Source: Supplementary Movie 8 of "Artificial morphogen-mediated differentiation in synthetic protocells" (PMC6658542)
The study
The authors use sound waves to arrange thousands of initially identical, membrane-free coacervate micro-droplets into a square grid on glass, then expose them to chemical gradients of "artificial morphogens" and film how they respond. There are no living cells. The droplets are made of the polycation PDDA and ATP, average about 68 µm across, and sit about 110 µm apart, centre to centre.

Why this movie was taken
It is one of the experiments with two opposing gradients. With the sound field off, two negatively charged additives were injected almost simultaneously at opposite edges of the chamber: the surfactant SDS from the left (70 µL, 50 mM) and the polyoxometalate POM (sodium phosphotungstate) from the right (30 µL, 50 mM), an SDS:POM molar ratio of 2.3. Single-panel greyscale optical microscopy of the central observation window, about 10 mm from the injection points; no fluorescent marker is shown. No clock or scale bar is visible in the frames supplied, and the frame interval is not known here.

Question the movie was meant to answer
Do the droplets change in appearance when exposed to the two opposing gradients, and if so when, how, and does it depend on position in the grid?

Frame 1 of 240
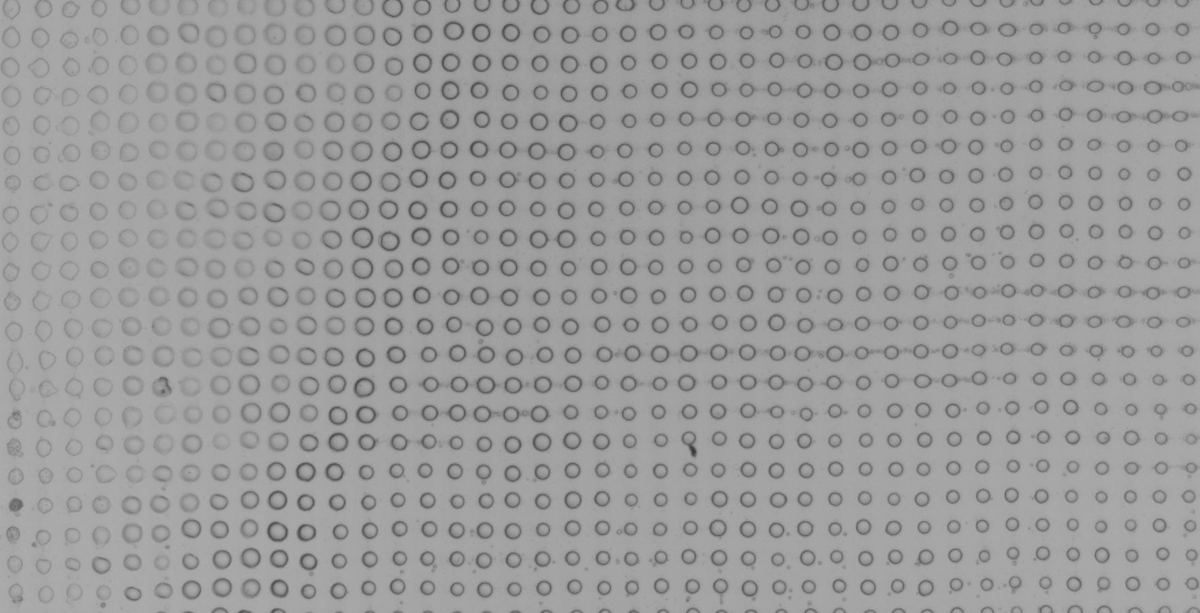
These protocells are coacervate droplets, a polymer-rich liquid held together by electrostatic attraction between cationic PDDA and anionic ATP. With no membrane, each droplet is bounded only by its interface with water, so small solutes can enter directly. The acoustic field that set their spacing is off, and they now sit on the glass in regular rows. SDS and POM are both anionic and can compete with ATP for PDDA; in other work, phosphotungstate binds PDDA at the surface of PDDA–ATP droplets and turns them into hollow vesicles with a POM–PDDA membrane (PMC6941959). The experiment asks whether a droplet's position between the two sources decides its fate.

The population is already not uniform. Toward the SDS side, most droplets have faint outlines and some are teardrop-shaped or irregular, but a few in the outermost column of the lower rows are mottled or dark inside, so a chemical response may already be under way there. Next come broad, pale discs, then a slanting band of large, dark-rimmed droplets. Beyond it, toward the POM side, droplets are mostly smaller, round and clear-centred, with faint material strung along some rows. Contrast here reflects refractive index, droplet shape and focus, so the pale zone could be an early SDS effect or uneven starting size, wetting or focus; one frame cannot separate these. No distinct POM-side response is evident yet.

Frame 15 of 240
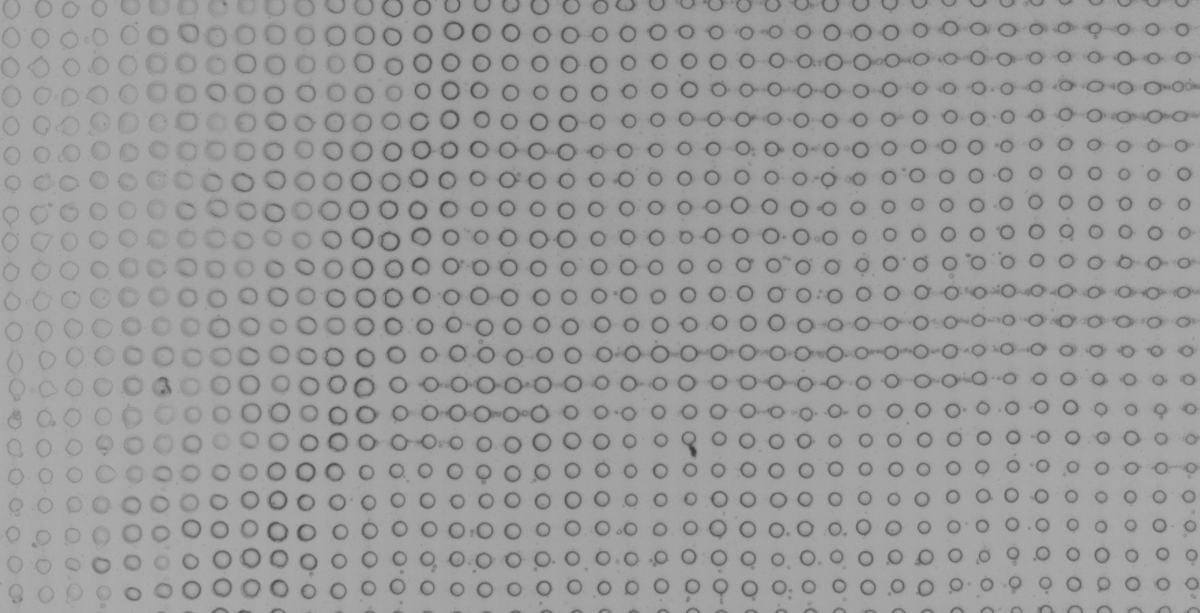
The protocells nearest the SDS source are losing their opaque interiors. The few mottled or dark droplets in the outermost column, and faint specks in some second-column neighbours, cleared by about frame 4 to the thin, faint outlines seen around them, then stayed clear. Light-scattering structure inside them therefore disappeared without the droplets vanishing. Probably a brief, weak pulse of SDS, spread by the injection, split the coacervate into fine domains that redissolved when the concentration fell; in the same study's SDS-only gradient, some droplets likewise darken inside and later clear again. If so, these droplets have recovered and should still be able to react.

The broad pale discs and the large, dark-rimmed band have not visibly moved or changed since the first frame, which fits differences present from the start better than a moving SDS front, though a very slow front remains possible. Toward the POM side, droplets stay round and clear-centred. The material strung between some rows looks slightly darker and could be incoming POM binding stray PDDA-rich coacervate, but droplet rims also gained a little contrast on both sides of the grid, so a slow optical drift could explain it.

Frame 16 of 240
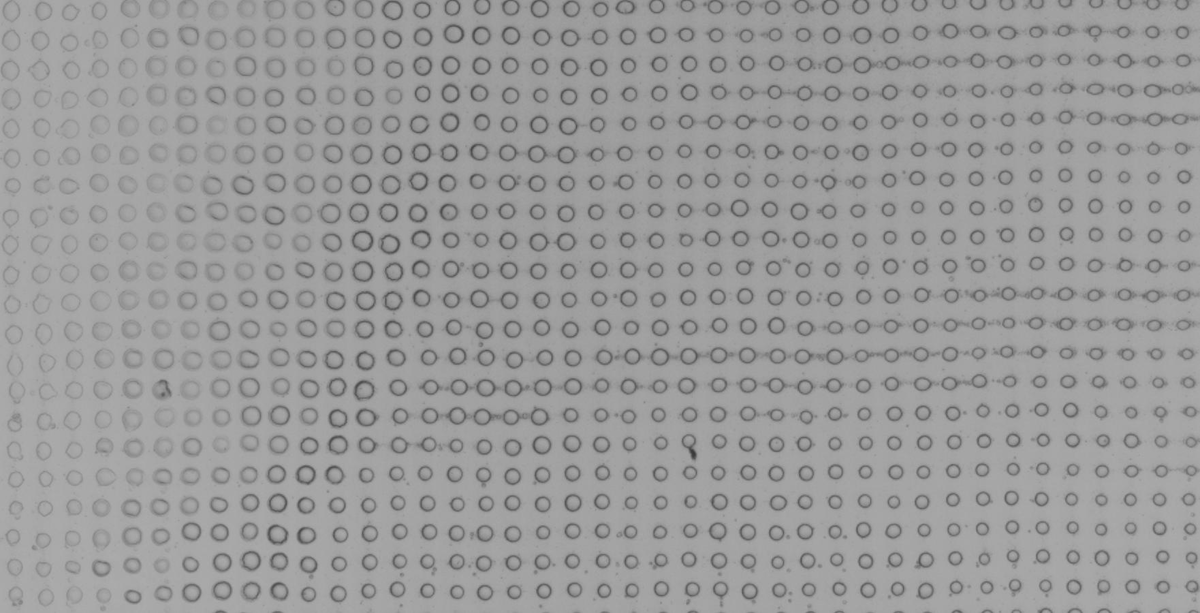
The protocells did not visibly change over this single frame. Droplets, the fine material between them and the debris all moved together by a tiny amount, so the field of view shifted; the droplets did not migrate or get carried by flow. In the middle of the grid, outlines, sizes and clear interiors are the same as before, and the pale discs and dark-rimmed band toward the SDS side hold their places. Any chemical response here is therefore slower than one frame interval, or has not yet begun.

Some of the strung material resolves into tiny round droplets sitting between larger ones in the same row. These are probably coacervate that collected along the acoustic trapping lines but never fused into a main droplet. That weakens my earlier suggestion that this material signals POM arrival: its presence is better explained by assembly, and it has not darkened further here.

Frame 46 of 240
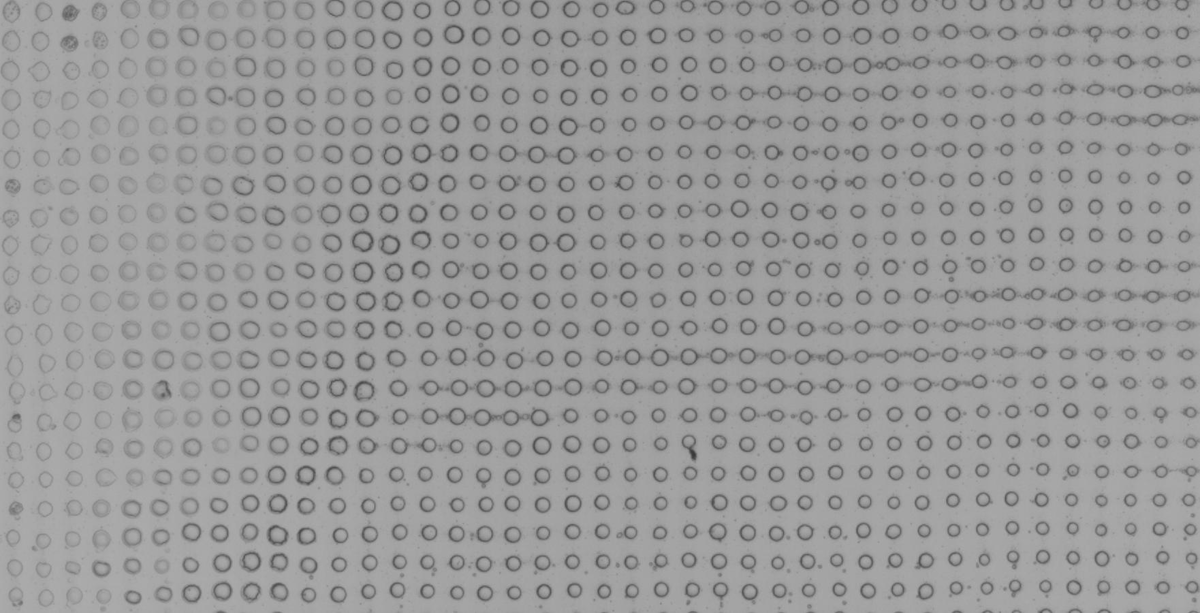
The protocells at the SDS edge have begun to restructure, and this time the response lasts. Through about frame 41 they were clear discs with faint outlines. By frame 46 several in the outermost column have mottled interiors, including one that was mottled in the first frames and then cleared, so clearing had not used it up. Near one corner, two droplets in the third column are dark throughout, with neighbours starting to speckle. They keep roughly their size and place, so the coacervate is reorganising internally rather than dissolving away. Probably SDS enters, binds PDDA and displaces ATP, splitting the uniform liquid into fine domains or water-filled pockets that scatter light. POM produces similar speckling in the same study's POM-only movies, so the appearance alone does not identify the anion; the position next to the SDS source points to SDS.

The broad pale discs are still unchanged, so that pale zone probably predates the chemistry.

Onset is abrupt but patchy, with unchanged droplets beside reacting ones, suggesting a local threshold and an uneven front. The rest of the grid, including the POM side, shows no comparable change.

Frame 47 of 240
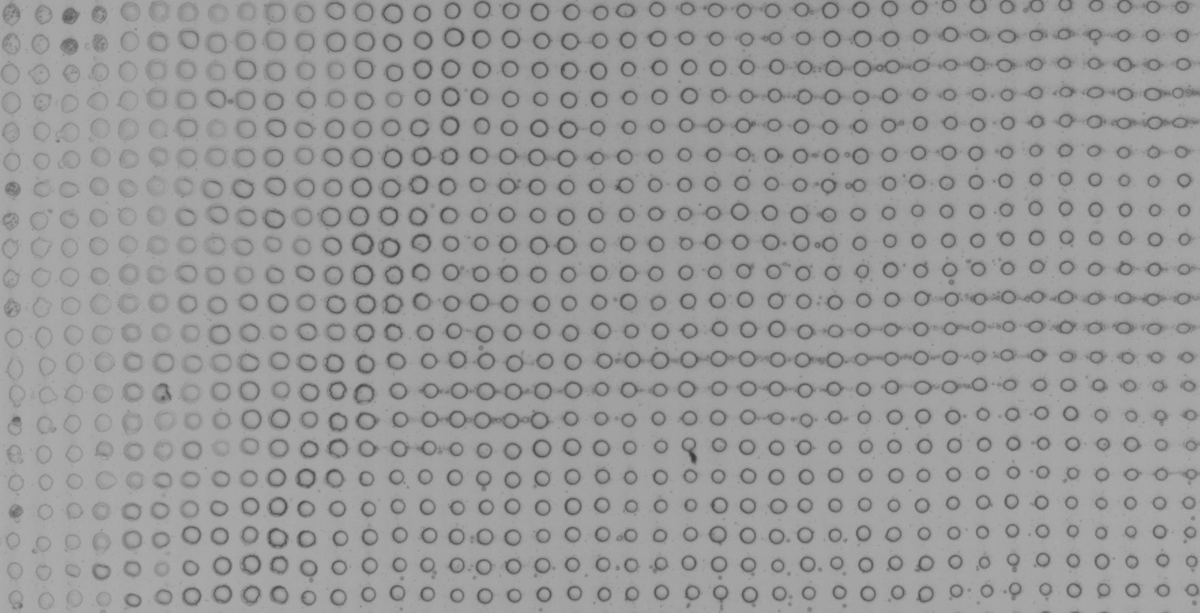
The protocells at the SDS edge are restructuring further, and the reaction is spreading between neighbours near the corner where it began. In the top two rows the third-column droplets stay dark, their fourth-column neighbours have gone from faintly speckled to clearly mottled, and droplets in the outer two columns are more speckled. Farther down the outermost column, several mottled droplets have also darkened. Speckling therefore looks like an early stage: scattering domains probably multiply as SDS enters and competes with ATP for PDDA. Outlines barely change, so fine phase separation inside each droplet still fits better than dissolution.

The deepest response remains in the third column rather than the one nearest the SDS source, which suggests uneven delivery or droplet-to-droplet differences in sensitivity.

Toward the POM side, droplets keep their clear interiors, shapes and sizes; they only shifted together with the field, so no POM response is visible yet.

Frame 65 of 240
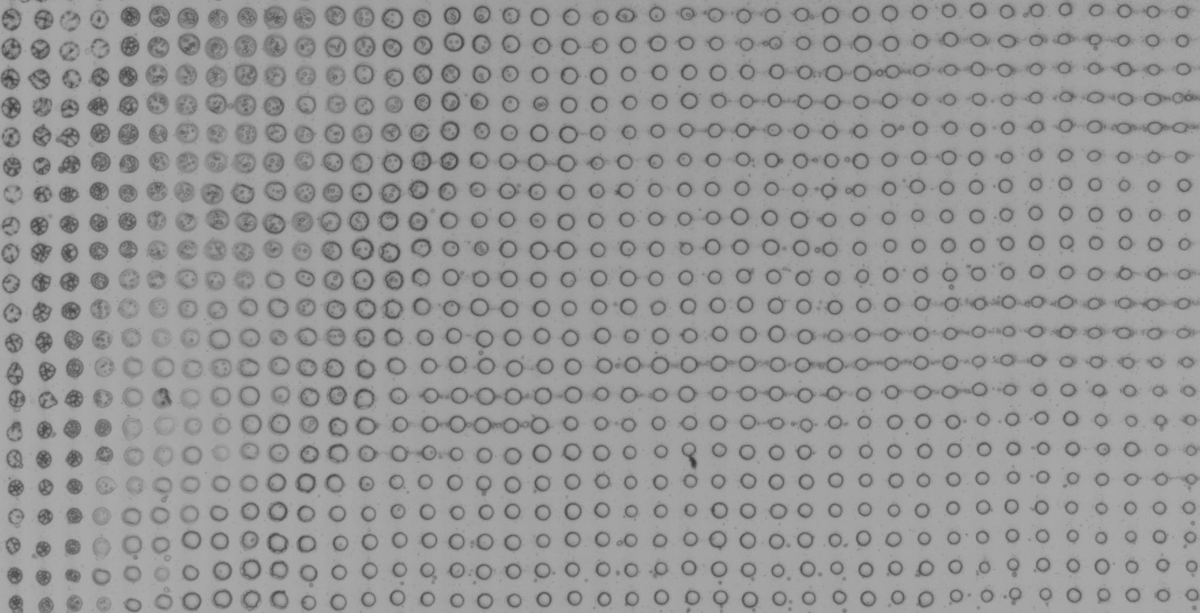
The protocells are forming internal compartments as a wave of response spreads from the SDS side. Each droplet goes through the same sequence: a few specks appear in its clear interior, the whole interior darkens with fine domains, then pale pockets enlarge between dark strands. An added anion is probably drawing PDDA away from ATP, opening water-filled vacuoles that coarsen by fusing while the repacked PDDA forms the strands. SDS is the likely trigger next to its source, but POM alone drives the same speck-to-vacuole sequence in well-mixed arrays of the same droplets, so POM may already contribute. Outer diameters hold, so the droplets are not simply dissolving.

The outermost columns are now the most advanced, so the earlier lead of the third column was a local exception. The response took about four frames per column over the first four columns (typical onset frames 48 to 60). Then roughly ten further columns speckled almost together, around frames 61–64, with the upper rows about five frames ahead of the lower ones. That jump suggests a shallow, slanted gradient crossing a threshold over a wide area, perhaps helped by flow. The pale discs and part of the dark-rimmed band are now speckling, so they were still reactive. Droplets toward POM remain clear.

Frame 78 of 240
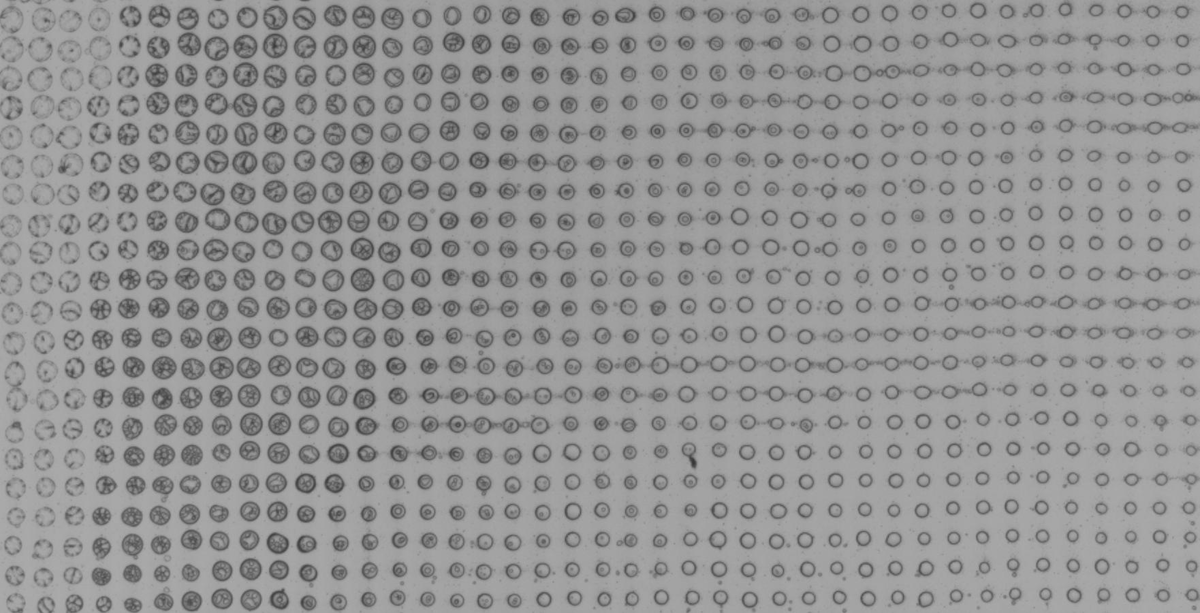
The protocells nearest the SDS source are hollowing out. In the outer three columns, pale pockets merged and the dark strands between them thinned and broke, leaving faint outlines dotted with specks. Because these outlines persist at roughly their earlier diameter, a thin skin, probably PDDA bound to the added anions, holds the shape while interior material disperses or collects at the rim.

Behind them, the pale discs and dark-rimmed band darkened by about frame 71, then opened large vacuoles between thick strands. Both follow the same sequence, so their initial differences did not keep them from reacting.

Farther on, many smaller droplets gained a single central spot or inner ring rather than many specks. This spread toward POM, reaching about two-thirds across the upper rows but less than halfway along the lowest. A smaller volume or a different anion dose could yield fewer vacuoles. The direction does not exclude POM as the trigger: in the same study's POM-only gradient, droplets far from the source speckle first and those beside it last, probably because high POM quickly stiffens the surface. Dilute POM meeting SDS could therefore also start the response on this side. Droplets nearest POM remain clear.

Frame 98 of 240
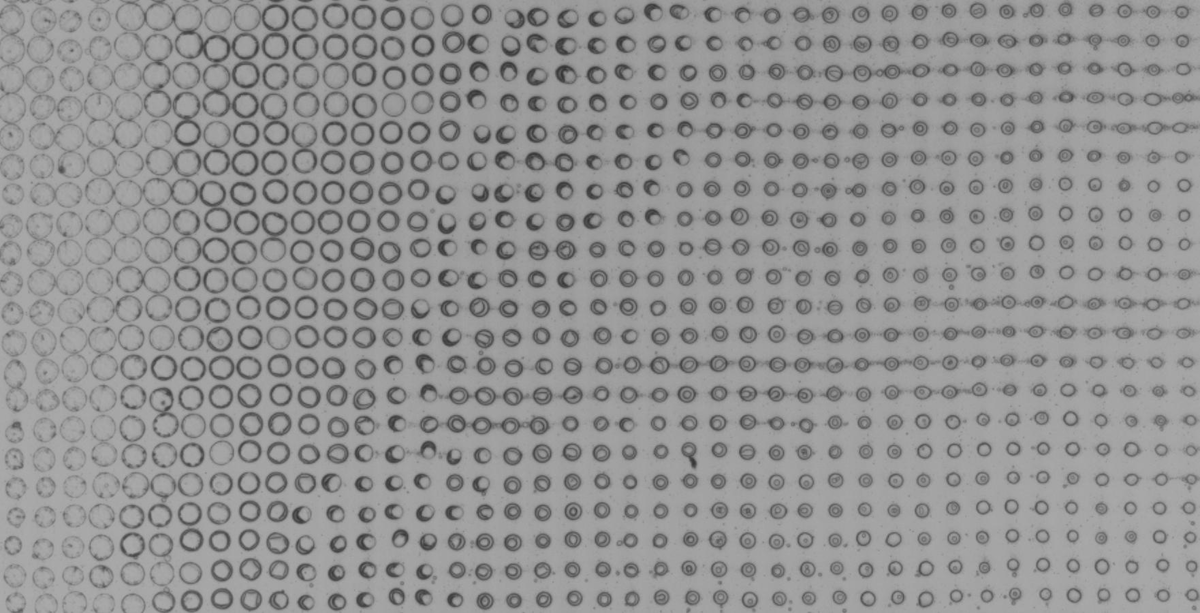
The protocells on the SDS side are turning from many-chambered droplets into single-chambered, hollow ones. Between frames 78 and 91 the strands retracted to the rim and the pockets merged, leaving thick-walled rings, as expected if interfacial tension drives vacuole fusion and pushes remaining coacervate outward. Nearest SDS, the walls then thinned into smooth, faint outlines, lost most of their specks, and widened until neighbours nearly touched. Probably water enters osmotically behind a thin skin; in other work, POM-treated PDDA–ATP droplets swell by ATP-driven water entry (PMC6941959). Clear swollen vesicles do not appear in the same study's SDS-only movies, so the skin probably contains POM as well as SDS and PDDA. Spreading on the glass could contribute.

Farther in, smaller droplets took another route from about frame 85: one vacuole pushed off-centre, leaving a dark crescent. About a hundred droplets are lopsided by frame 98, and in more than four-fifths the dark side faces SDS, that is, away from POM. The gradient or its flow therefore sets the weak side. With POM alone, the dark side also tends to face away from the POM source, so attack by SDS on that face is not needed.

Central spots or inner rings have now reached most columns toward POM, still lagging in the lower rows.

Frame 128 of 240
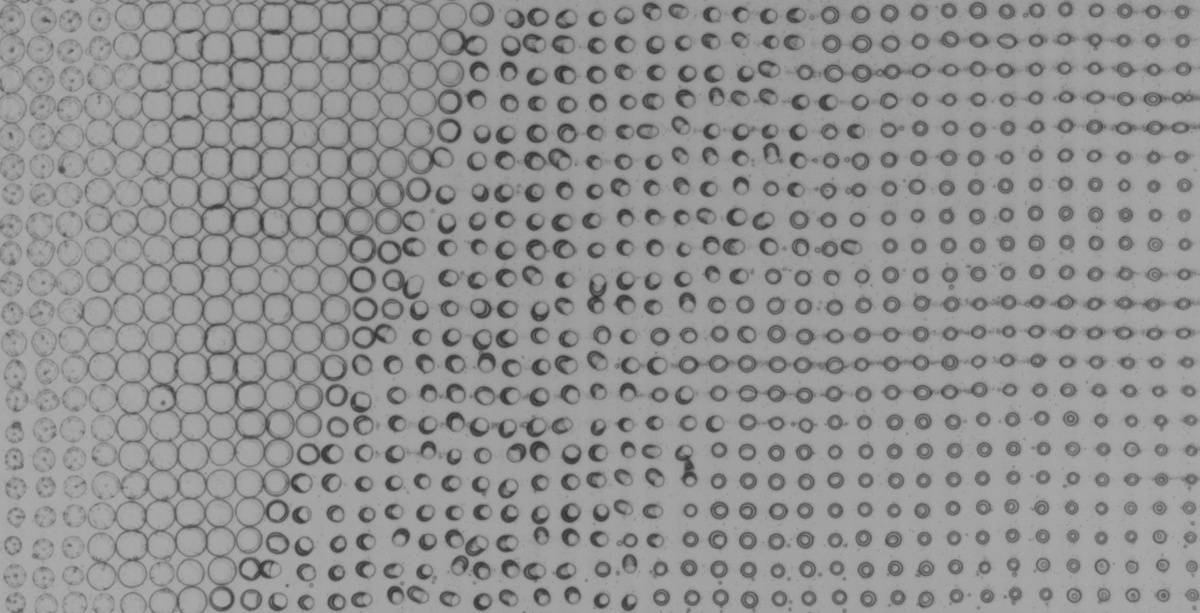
The protocells on the SDS side have become swollen, thin-walled vesicles. Row by row, thick rings thinned and widened until neighbours met at about the lattice spacing, roughly 110 µm, and flattened against one another, some becoming almost square. Most do not merge despite this contact, supporting a stabilising skin around a watery interior. Osmotic water entry fits the expansion better than spreading alone. The outermost three columns went the other way: having widened by frame 98, they shrank apart from about frame 110 and became speckled again. Prolonged SDS exposure may have crumpled or partly dissolved their skins.

The vesicle front moved quickly until about frame 113, nearly tripling the number of clear vesicles in 15 frames, then slowed at a slanted border. Beyond it, droplets keep dark crescents: off-centre vacuoles bulge from a coacervate lump instead of swelling into vesicles. This lobed form spread several columns toward POM, again reaching farther in the upper rows. The same balloon-like bodies form in the study's well-mixed 1 mM POM movie, where no SDS is present, so POM has very probably reached this zone and shaped it. Nearer POM, droplets remain compact, with central spots or inner rings. Position now separates distinct fates, with the border probably set by the local balance of SDS and POM.

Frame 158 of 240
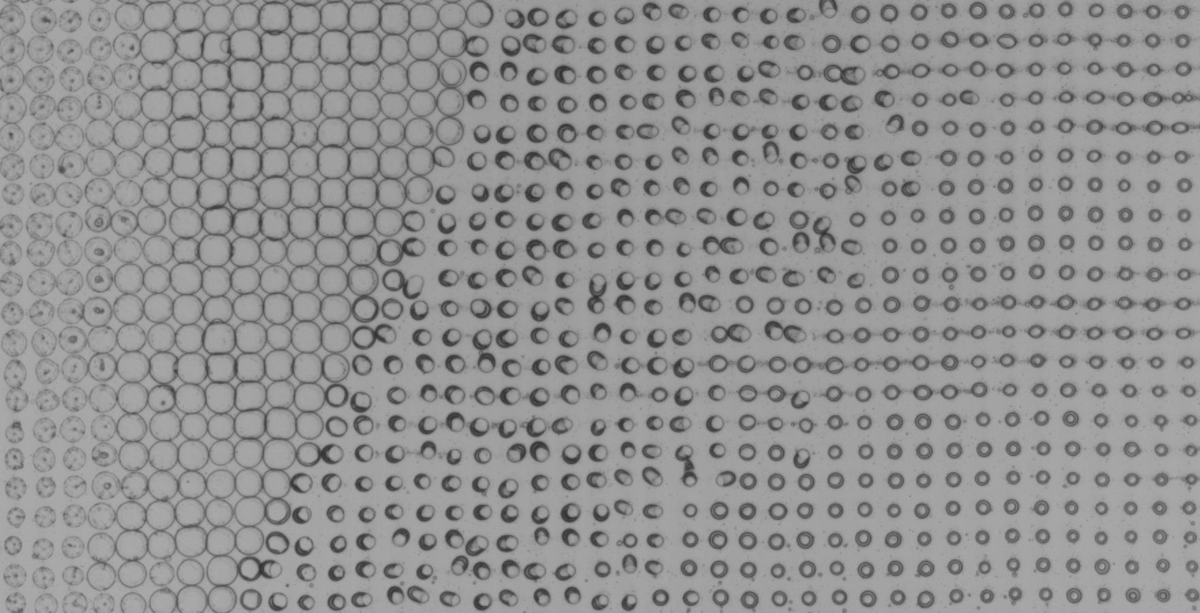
The protocells are settling into zones, with most change now at the zone borders. The vesicle front has advanced only about a column in places, as a few thick rings thinned and swelled, so swelling is close to stalling. The lobed border is still moving toward POM, but one droplet at a time: within about five frames a concentric vacuole shifts off-centre and bulges out, while neighbours stay symmetric. Timing is thus local, as for a thin wall that suddenly gives way, but direction is not. About 85% of some 200 lopsided droplets keep their dark cap toward SDS and bulge toward POM, although tilts vary, so a gradient or flow biases which side yields.

Nearer POM, many central spots and double outlines have opened into simple, thick-walled rings, suggesting vacuole growth without escape. Rings like these also form beside the source in the study's POM-only gradient, which makes POM-stiffened walls the likelier explanation than weak SDS alone.

At the SDS edge, several clear fourth-column vesicles gained a central dark clump from about frame 143, and some shrank. The crumpling of the outer three columns is thus creeping inward, which fits prolonged SDS exposure destabilising skins and collapsing residue, though this remains a guess.

